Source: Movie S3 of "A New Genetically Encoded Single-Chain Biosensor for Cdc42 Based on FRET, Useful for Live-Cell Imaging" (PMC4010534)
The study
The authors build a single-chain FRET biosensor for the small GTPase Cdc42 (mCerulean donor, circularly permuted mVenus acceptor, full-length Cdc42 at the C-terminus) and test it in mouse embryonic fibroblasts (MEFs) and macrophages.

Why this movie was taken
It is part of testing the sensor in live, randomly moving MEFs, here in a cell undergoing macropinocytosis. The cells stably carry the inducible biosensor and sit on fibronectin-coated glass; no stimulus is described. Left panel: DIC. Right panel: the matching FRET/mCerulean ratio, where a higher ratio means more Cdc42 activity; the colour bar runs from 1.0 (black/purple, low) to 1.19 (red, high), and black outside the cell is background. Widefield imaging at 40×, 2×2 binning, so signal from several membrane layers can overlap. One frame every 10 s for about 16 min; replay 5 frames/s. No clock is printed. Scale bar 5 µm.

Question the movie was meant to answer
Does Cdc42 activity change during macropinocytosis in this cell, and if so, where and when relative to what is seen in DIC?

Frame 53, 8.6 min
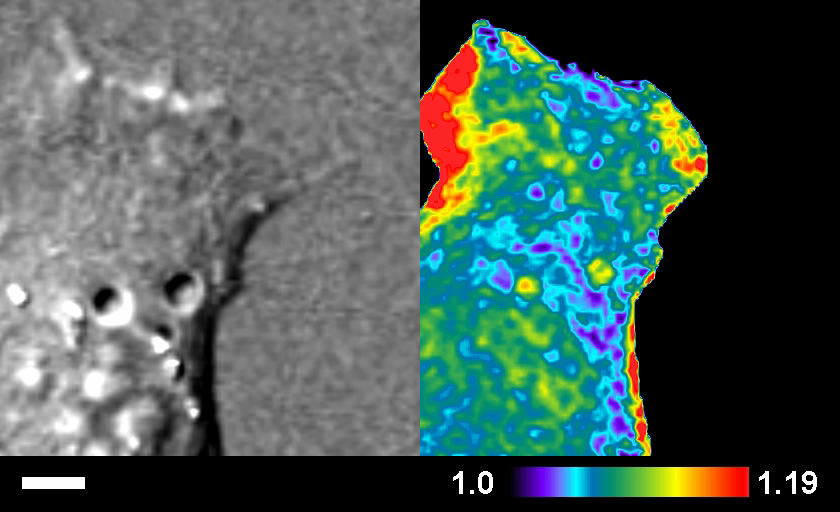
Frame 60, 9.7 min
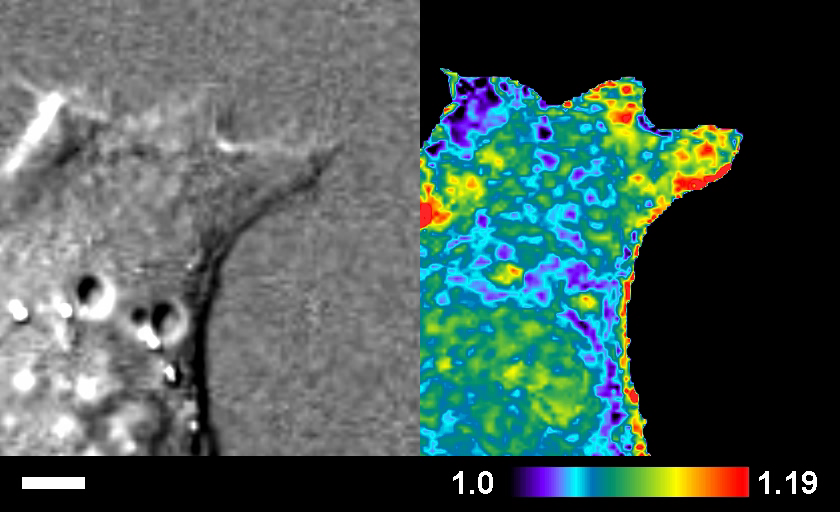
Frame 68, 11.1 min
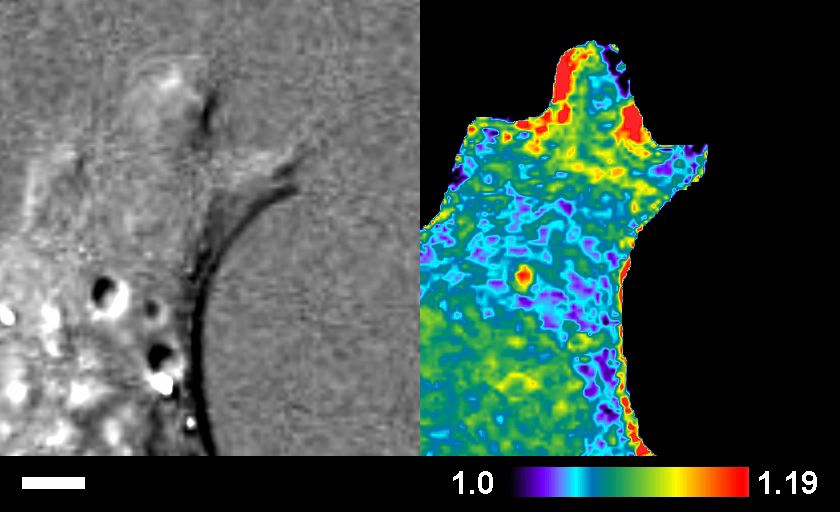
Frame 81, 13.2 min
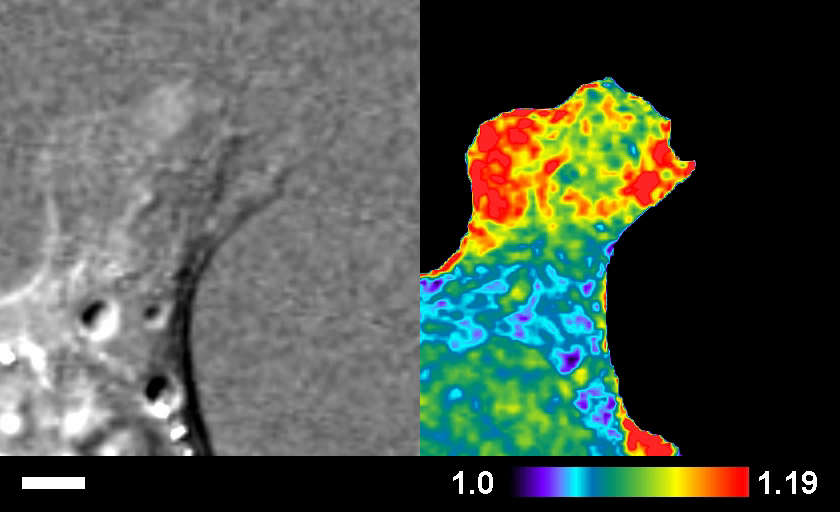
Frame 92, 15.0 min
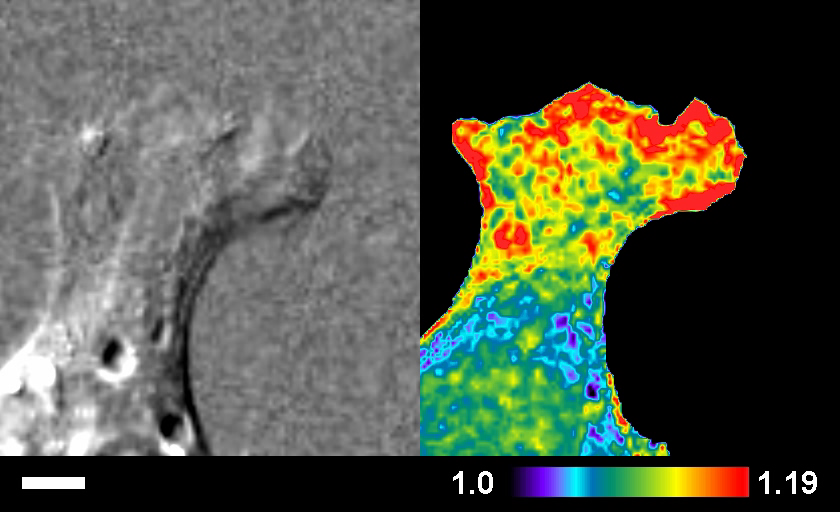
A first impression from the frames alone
A collapsing ruffle carries a low-ratio patch inward, the opposite of the vacuole spots. Seen: the tip fold becomes a crescent, then a dot moving inward, and a low-ratio patch moves with it at about the same frontward panel offset as the vacuole spots. It fades as the dot disappears, leaving no vacuole. Inference: two kinds of inward-moving structure carry opposite ratios, failed fold low and rounded vacuole high. Active Cdc42 might mark membrane that succeeds in forming a vacuole, or the patch might carry GAP activity. A simpler reading is that a thick fold and a vacuole bias the ratio in opposite directions.

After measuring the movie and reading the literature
Inward-moving low Cdc42 patch does not prove failure
One collapsing fold at the cell's tip carries a low Cdc42-sensor patch inward, but one of the two folds that did become vacuoles was also low before it rounded, so this movie cannot show that low signal marks failure.

What could not be tested comes first. Only ratio panels are published, so there are no raw intensities, volume marker, F-actin or inactive-sensor control, and the cause of a low ratio stays open. Fate can be compared in one failed and two successful events, all in one cell.

The observation itself is real. Late in the movie the tip fold thickens into a crescent, shrinks to a dot and travels about 7 um inward in about two minutes, leaving no vacuole. A low patch rides with it: at the panel-corrected position the ratio is below every equal-edge-distance spot in 8 of 10 frames, and sampling the track a few frames early or late removes most of the dip. The offset agrees with that of the vacuoles only to about half a micrometre. The last frames are weak, and the dot alone does not fix the offset.

Is low ratio a mark of failure? As a strict rule, no. One of two folds that became vacuoles, vacuole 2, was low before it rounded, 1.04-1.08 against 1.03-1.07 for the failed fold, and it then showed a higher centre inside a low ring. The other, vacuole 1, goes against my reading: its precursor was not low in five of six early frames, and it became high from frame 14. Which fold is deeper depends on the method. Edge-matched, the successful fold is lower (-0.071 against -0.031); with local discs the failed fold is (-0.080 against -0.044). I therefore do not rank them, and a graded difference by fate is neither shown nor excluded.

Low ratio over strong DIC folds is more general. All eight fold intervals measured in this movie have negative edge-matched means, though local discs give only small deficits for the wide ruffles. Both other movies agree, one cell each (41/41 and 19/19 sampled frames). The likeliest account is that thick, layered folds read low and thin or cytosol-displaced places read high, from inactive cytosolic sensor or from background bias of the kind described at thin edges. A phagosome dark in YFP with high ratio fits; a nucleus that reads high does not. Truly low Cdc42 in folds remains possible. Channel motion is very unlikely, since both images are simultaneous; retraction may contribute early, but the patch keeps moving in while the edge advances.

The paper reports elevated macropinosomes and shows only the early events. The nearest known paper, on ratio artefacts in thin regions, does not treat folds. What is new is small: one failed fold tracked low, and one low fold that became a vacuole anyway.

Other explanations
A. Cdc42 level marks which fold succeeds. For: vacuole 1 never clearly low; failed fold deepest by local disc. Against: vacuole 2's fold was low before rounding and has a low ring. As a strict rule it fails in 1 of 2; as a graded tendency it is not excluded. About 10%.
B. Really low Cdc42 activity (or GAP) in folds generally. For: channels simultaneous, flat-field and background corrected. Against: no volume or inactive-sensor control; thin regions are prone to ratio bias. About 28%, lying inside the 70%.
C. Ordinary drop of Cdc42 on retraction: Fig 3 activity correlates positively with edge velocity; the tip retracts y 48 to 78 in frames 69-72. Against: the patch moves on to 25-47 px from the edge while the edge advances (74-78). About 15% as main cause; likely contributes early.
D. Motion between FRET and donor images: very unlikely, acquired simultaneously.
E. Noise or display: not supported, null and time-shift tests.
F. Something else, about 5%.

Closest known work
Nearest: PMC8418531 (opened in passages): background and low signal in thin regions make artefactual ratio gradients, including with a Cdc42 sensor at the edge. Same kind of bias; it does not treat folds or vacuoles.
PMC4010534 (source, opened in passages): elevated macropinosomes; no failed ruffle or low fold.
PMC4766498 (opened in passages): Cdc42 active at the fibroblast edge, also in retraction; no moving fold.
PMC4179697 (opened in passages): many ruffles recede soon after forming; Cdc42 need not established.
PMC10297213 (opened in passages): Rac1/Cdc42 ruffling model that excludes membrane folds.
PMC8203412 (search abstract only): premacropinosomes that do not close after Rac1 switch-off.
Left as new: one low-ratio fold tracked inward without forming a vacuole, and one low fold turning into a vacuole with a high centre and low ring. The cause is untested.

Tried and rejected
My first version said the successful fold was 'lower still' than the failed one. That rested on one method; local discs reversed it, so the claim is withdrawn. Local nulls for wide ruffles include parts of the same fold and of other bright or dark areas, so neither ranking is trusted. First vacuole-offset fit scattered and crashed. Free minimum search jumped to edges. First other-movie script gave no output, redone. In S1 the zero-offset correlation was only -0.04; the panel offset (-32,0) was then found independently from the cell footprint. Unsigned offset maps were not decisive for the dot, folds 1-7 or the left fold 16-21.

